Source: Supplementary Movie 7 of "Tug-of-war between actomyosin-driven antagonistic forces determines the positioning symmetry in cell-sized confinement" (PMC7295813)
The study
The authors enclose actin-intact metaphase Xenopus laevis egg extract in water-in-oil droplets surrounded by a phospholipid monolayer, squeezed between PDMS-coated glass slides into a quasi-two-dimensional shape. There are no whole cells. Nocodazole is added to all extracts to prevent microtubule polymerization. They study how actin and myosin behave and how internal material is positioned.

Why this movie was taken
It is one of a set of drug treatments testing which molecules matter for the actin behaviour. This droplet contains 200 µM cytochalasin D, an actin polymerization inhibitor. Left panel: fluorescence, shown in yellow, presumably the TMR-LifeAct label for actin filaments used throughout the study. Right panel: bright field of the same droplet. The printed clock (min:s) runs from 0:00 to 30:00; 0 is when the sample was warmed from ice to 20 °C to start actin polymerization. Images were normally taken every 3 s by epi-fluorescence. Chamber height 100 µm; scale bars 100 µm.

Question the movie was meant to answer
How do the actin signal and the droplet contents behave over time when cytochalasin D is present?

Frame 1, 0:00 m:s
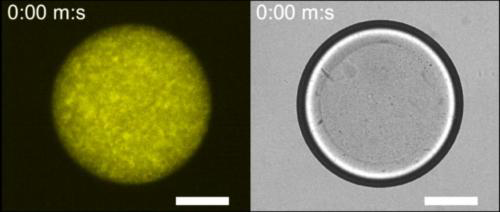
The droplet is a cell-sized parcel of cytoplasm, about 300 µm across, holding metaphase frog egg extract: actin, myosin II, their regulators, energy supply, vesicles and organelles, all bounded by a phospholipid monolayer instead of a cell membrane and cortex. In untreated extracts of this kind, warming lets actin assemble into a network that myosin II crosslinks and pulls on. The network contracts while filaments turn over, producing flows or waves that can carry trapped granules and organelles. Nocodazole removes microtubules, so any organised transport should depend mainly on actomyosin. Cytochalasin D caps barbed ends, blocking elongation; the test is whether contraction and sorting of contents survive without new filament growth.

At the start, the extract is essentially unsorted. LifeAct, presumably the fluorescent label, fills the droplet with a fine, mottled signal and shows no cortical ring, central cluster or contracting front, while granules in bright field are scattered throughout. The mottling probably reflects small actin clumps or short filaments, perhaps present before warming, but vesicles that exclude or collect the probe could look similar. LifeAct also binds actin monomers, so brightness alone does not prove a connected network, and one frame cannot show whether anything is contracting.

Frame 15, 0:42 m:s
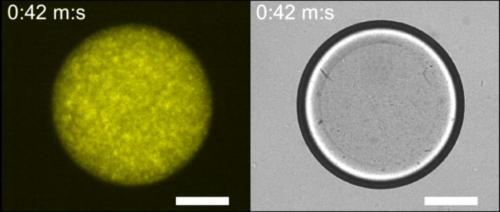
The actin in this droplet has not organised into a contracting network during the first 42 seconds of warming; it spreads slightly instead. LifeAct still reaches the boundary on all sides, and most of its patches are the same ones seen at 0:00, moved a little farther apart, by just under 1%. The droplet outline widens by about the same amount, so the cytoplasm is probably being stretched passively as the squeezed droplet settles and flattens. Contraction would bring the patches together. There is no cleared rim or central build-up, and bright-field granules stay dispersed.

This fits cytochalasin D keeping filaments too short or too few to connect across the droplet: myosin II could then tug on local clumps without passing force over long distances. A slow start is already less likely, because in the study's untreated droplet actin has left the rim by 0:30 and formed a dense core by 0:42, although timing could differ between extract batches. Small granules blurring or disappearing individually could simply be diffusing out of focus in the 100 µm deep chamber.

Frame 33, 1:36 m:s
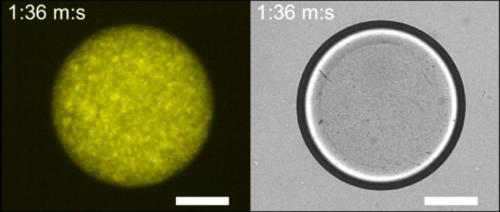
The extract still shows no coordinated contraction 96 seconds after warming. The LifeAct patches do move together, but outward: between 0:42 and 1:36 they separate by about another 1%, slightly more than the droplet outline widens. Most can be followed through the interval while their brightness fluctuates, and they neither merge nor approach the centre. Actin reaches the droplet edge, and fine granules remain dispersed, with only a weak outward drift near the rim. Larger particles at the rim hold their places, but they could be stuck to the lipid boundary or the chamber surface.

A shared outward motion that keeps pace with the widening outline is probably passive flattening of the droplet, since myosin II pulling on a connected network should shorten distances between patches. It does not tell us whether the patches are linked, because separate clumps in a spreading fluid would also move apart. With barbed ends capped by cytochalasin D, too little connected actin is the likelier reading; the study's untreated droplet has a dense actin core by this age.

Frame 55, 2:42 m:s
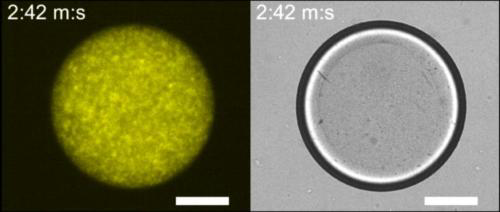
The actomyosin in this droplet still does not contract as a connected body 2 min 42 s after warming. LifeAct remains spread to the boundary, and its patches continue to move apart, by a little over 1% since 1:36, as the droplet keeps widening. They persist through the interval without growing, joining or travelling inward. Fine granules jitter or fade individually and stay dispersed.

A larger, faint body well inside the rim keeps its position and becomes more distinct. The actin patches spread while it stays put, so it is probably attached to a chamber surface, or lies at a depth that is not moving, and it is a poor tracer of flow in the cytoplasm. Settling into better focus could explain its growing contrast.

The extract therefore stretches passively, carrying small actin clumps or vesicles with it. That would follow if capped filaments are too short to link up, leaving myosin II nothing continuous to pull on, though a weak network that yields without contracting is also possible. In the study's untreated droplet, a dense actin cluster and an actomyosin wave have appeared before this time, which makes a simple warming delay less likely.

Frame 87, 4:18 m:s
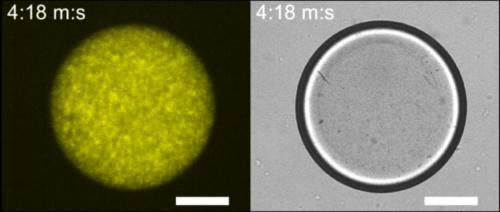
The extract remains unsorted and shows no contraction at 4 min 18 s, so actomyosin still has no visible droplet-wide effect on its contents. LifeAct fills the droplet to its boundary. Its patches still spread outward, by about 1% since 2:42, in step with the slowly widening droplet, and their brightness fluctuates without growth, fusion or inward movement. A bright patch near the centre can be followed through the interval while shifting only a few micrometres.

Fine granules still come in and out of focus individually. The faint body inside the rim keeps its place, while one small granule nearby drifts only a few micrometres, which suggests thermal motion or weak local drift rather than a strong shared current.

The persistent patches may be slowly diffusing actin clumps, probe-binding vesicles, or material attached to a surface that is itself being wetted as the droplet flattens. They need not be connected; cytochalasin D probably leaves myosin II without filaments long enough to transmit force between them.

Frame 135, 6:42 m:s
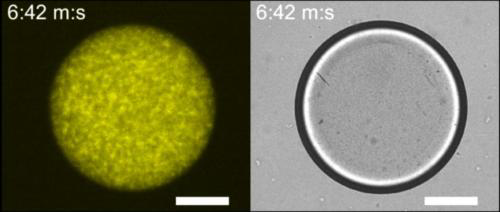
The extract stays unsorted through 6 min 42 s, and actomyosin still gathers nothing across the droplet. LifeAct reaches the boundary throughout, with no cleared rim or central cluster, and its patches continue to move apart by about 1% as the droplet widens. The mottling has become gradually stronger, with about a fifth more contrast than at the start but no coarser grain, while total brightness is almost unchanged. LifeAct is therefore becoming more unevenly distributed, probably because residual actin slowly gathers locally or because patches settle toward the focal plane; neither is contraction.

A bright patch just off the centre persists throughout and shifts by only a couple of micrometres. The small granule that had drifted earlier wanders a few micrometres, while another that comes into focus near the faint body shifts only slightly. This individual motion favours thermal motion and suggests no tight mesh holds these granules. A sparse, non-contracting network remains possible, but capped filaments too short to connect, leaving myosin II unable to pull over distance, is probably the simpler explanation.

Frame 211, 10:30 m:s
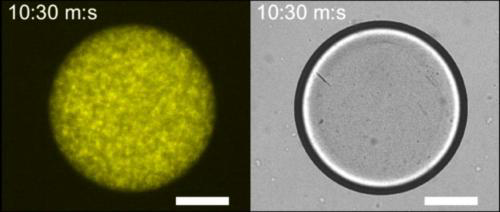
The extract still does not contract or sort its contents by 10 min 30 s. LifeAct reaches the boundary throughout, without a cleared rim, a travelling front or a central build-up. Its patches spread by about another 2% over these nearly four minutes, more slowly per minute than before, as the widening of the droplet nears its end. Part of the pattern also rearranges locally, yet many patches persist, and their contrast has risen by more than a quarter since the start without any clear increase in size. This is not evidence of a growing actin network.

Granules continue to move independently. One below the faint body comes into view and wanders several micrometres, while another nearer the rim gradually fades where it is, probably leaving focus. The faint body stays put, becoming darker, and no shared current carries the granules.

Untreated extract contracts rapidly on warming and gathers its organelles into one cluster (PMC13639344); the study's untreated droplet does so within the first minute, so a simple delay is no longer convincing. Cytochalasin D probably prevents filaments from becoming long enough to percolate into a network, leaving myosin II without a continuous load-bearing structure. Inactive myosin is not excluded by this movie alone.

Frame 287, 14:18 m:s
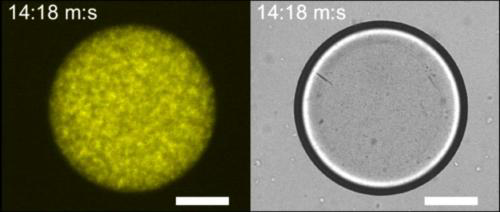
The extract still shows no contraction or sorting by 14 min 18 s, so the absence of droplet-wide actomyosin activity is sustained rather than a slow start. LifeAct reaches the boundary throughout. Its patches move apart by only about 1% over nearly four minutes, and most of them persist, so the outward stretching is dying away together with the widening of the droplet. That shared timing supports passive settling as its cause. The rise in patch contrast is levelling off too, with no clear change in patch size, which argues against gradual growth of an actin network.

In bright field, the graininess of the cytoplasm does not change measurably. Granules remain dispersed and move individually by only a few micrometres, with no net inward or outward drift, and the larger faint body still holds its position. Nothing here looks like actomyosin-driven transport. Probably, capped filaments remain too short to connect, so any active myosin II has no continuous network through which to gather these contents.

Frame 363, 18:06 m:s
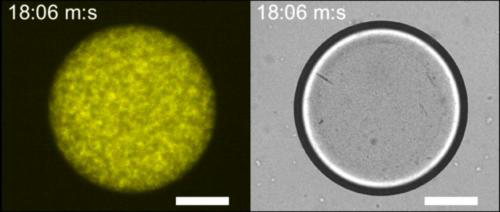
The actin signal has become close to static by 18:06, still with no contraction. The outward spread of the LifeAct patches has almost stopped, at less than half a percent since 14:18, as the droplet's own widening ends. Several patches, including a bright one just off the centre and others toward the rim, hold their places to within a few micrometres for almost four minutes while their brightness fluctuates, and none visibly draws in its neighbours.

The pattern has therefore settled from one that was being stretched outward, with some local rearrangement, into one that mostly persists in place. Such persistence suggests clumps too large to diffuse far, settled onto a surface, or held in a weak gel, so a simple fluid is not the only reading. If a gel exists, myosin II is not visibly contracting it; with barbed ends capped by cytochalasin D, filaments are probably too short or poorly connected to carry tension. In bright field, the graininess shows no clear trend, the faint body stays put, and the granules remain dispersed.

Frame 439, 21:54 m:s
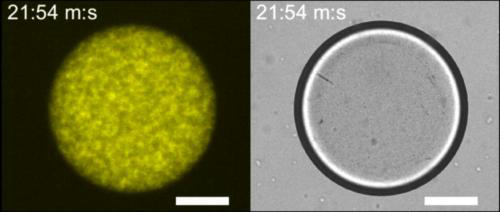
The extract still does not contract, and its actin pattern is now almost frozen. The bright LifeAct patch off the centre and many of its neighbours keep their places and spacing through 21:54, extending the persistence noted at 18:06 to more than seven minutes. Brightness flickers, but no patches merge, the rim is not cleared, and in bright field the granules stay dispersed and the faint body stays put.

The unchanged spacing means that no net contractile strain builds up between clumps, which is what myosin II would produce if it were pulling on a connected network. It does not require a gel: clumps several micrometres across in viscous cytoplasm would probably diffuse only a few micrometres in this time, and surface attachment would hold them even better. Cytochalasin D therefore probably leaves clumps of short, capped filaments that persist without linking across the droplet. A weak gel with inactive myosin could look the same.

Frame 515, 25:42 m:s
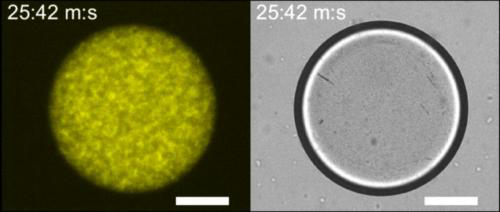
The extract does not visibly change between 21:54 and 25:42: actin stays spread to the boundary as fixed patches, and actomyosin neither contracts nor sorts the contents. The bright LifeAct patch off the centre and its neighbours keep their spacing, now for more than eleven minutes. Slight softening of the mottling at the end is within the flicker between moments. In bright field, the faint body stays put and fine granules remain dispersed.

The longer hold makes slow, creeping contraction less likely, since even a weak steady pull should by now have shifted patches together. It does not separate large, slowly diffusing clumps from clumps settled on a surface or held in a weak, passive gel. Declining ATP could contribute to stillness this late, but would not readily explain why contraction was missing from the first minutes. Cytochalasin D blocking filament growth, leaving myosin II no connected network to pull, probably remains the best explanation.

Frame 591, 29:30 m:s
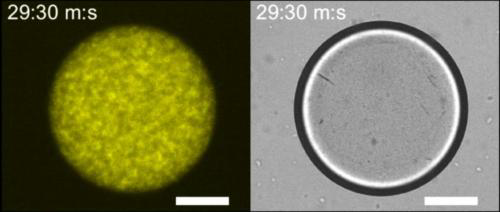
The extract ends the movie as it began in the respect that matters: over almost thirty minutes actomyosin has neither contracted nor sorted the droplet's contents. LifeAct still fills the droplet to its boundary, and the bright patch off the centre and its neighbours keep their spacing, now for about fifteen minutes. That patch remains as distinct as it was at 25:42. In bright field, the faint body stays put and fine granules remain dispersed, some still appearing and fading individually.

Small granules appearing and fading while larger actin patches hold still fits either slow, separate clumps or a passive, open gel that lets small particles through. Neither shows myosin II generating tension across the droplet. Contraction and sorting therefore probably need new filament growth, which cytochalasin D blocks. The study's untreated droplet, which contracted and gathered its granules within a minute, supports this; the files do not say whether it came from the same batch of extract.

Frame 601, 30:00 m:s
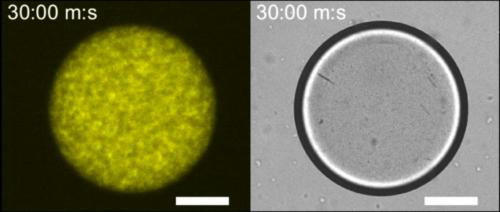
The extract does not visibly change in the last 30 seconds: actomyosin still neither contracts nor sorts the contents at 30:00. LifeAct reaches the boundary on all sides, and the bright patch off the centre and its neighbours keep their spacing. In bright field, the faint body holds its place and fine granules remain dispersed.

The slow changes over the movie are in the actin pattern. Its patches were carried apart while the droplet widened, became more contrasted over the first quarter of an hour, and then settled into a nearly fixed arrangement; none of this became contraction. Persistent clumps, whether separate, settled on a surface or held in a passive gel, are evidently not enough for myosin II to gather material. Cytochalasin D probably removes the long, renewing filaments that would carry tension between them, although LifeAct cannot show filament length or myosin activity directly.

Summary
In untreated extracts of this kind, warming lets actin grow into a crosslinked network that myosin II contracts, gathering granules and organelles into one cluster (PMC13639344). This droplet tests that system with cytochalasin D capping barbed ends and nocodazole removing microtubules. At 0:00 the LifeAct signal, presumably reporting actin, was already mottled and spread to the droplet boundary, and granules were scattered. Through 30:00 there was no inward front, cleared rim, central cluster or wave. The actin patches instead moved apart. Distances between them grew by roughly 8%, nearly all before about 14:18, while the droplet outline widened by about 5–6% with the same slowing time course. This was probably passive flattening in the chamber, and it is the opposite of contraction. Many patches persisted throughout, with gradually less local rearrangement, and from about 14:18 they were nearly fixed. Their contrast rose by about 30% in the first quarter of an hour at almost constant total brightness. Granules moved individually by a few micrometres, with at most a weak outward drift in the first five minutes. Capped filaments were probably too short to connect across the droplet, so myosin II had nothing continuous to pull on.

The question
With cytochalasin D, actin neither contracts nor makes waves, and the droplet's contents are not gathered or positioned. The movie answers this descriptive question clearly. The study's untreated droplet in the same chamber height (Supplementary Movie 1) clears its rim by 0:30, has a dense core by 0:42 and shows a ring-shaped wave at 1:57, so thirty quiet minutes are not a slow start. A phalloidin-treated droplet (Supplementary Movie 8) also contracts, with its rim clear by 1:24. The mechanism is answered only partly. The result fits a need for filament growth, but the files do not say whether the droplets share an extract batch or solvent control, and the movie does not show filament length or myosin activity. The faint body used as a marker is weak evidence: it is recognisable by 0:42 and then stays put while nearby actin patches move outward, so it probably lies on a chamber surface.

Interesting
First, the actin patches spread with the droplet and then hold still without contracting. They could be separate clumps, probe-binding vesicles, surface-attached material or a weak passive gel. I am confident of the spreading and persistence, but not of their cause. The patches separate somewhat more than the outline widens, perhaps because they are seen near a flattening face. Photobleaching recovery, tracer beads, a membrane dye and z-stacks would separate these.

Second, the mottling is about four times more contrasted at 0:00 than in the untreated droplet, strengthens early, and becomes only slightly coarser late, by roughly 10% between 10:30 and 30:00. Residual actin may slowly aggregate even with barbed ends capped. I am fairly sure of the early contrast rise, since the blur of the droplet edge stays constant, but less sure of the coarsening and of the cause. Confocal imaging with a correlation-length measurement, with and without latrunculin, would test it.

Third, bright specks in the surrounding oil increase mainly in the first four minutes, from a few to about twenty, and then level off. They could be tiny aqueous droplets or lipid aggregates, and might indicate exchange across the monolayer. I am moderately sure they increase, but drift or focus could explain it. Labelling lipid and a soluble cytoplasmic dye, and imaging an extract-free droplet, would show what they contain.

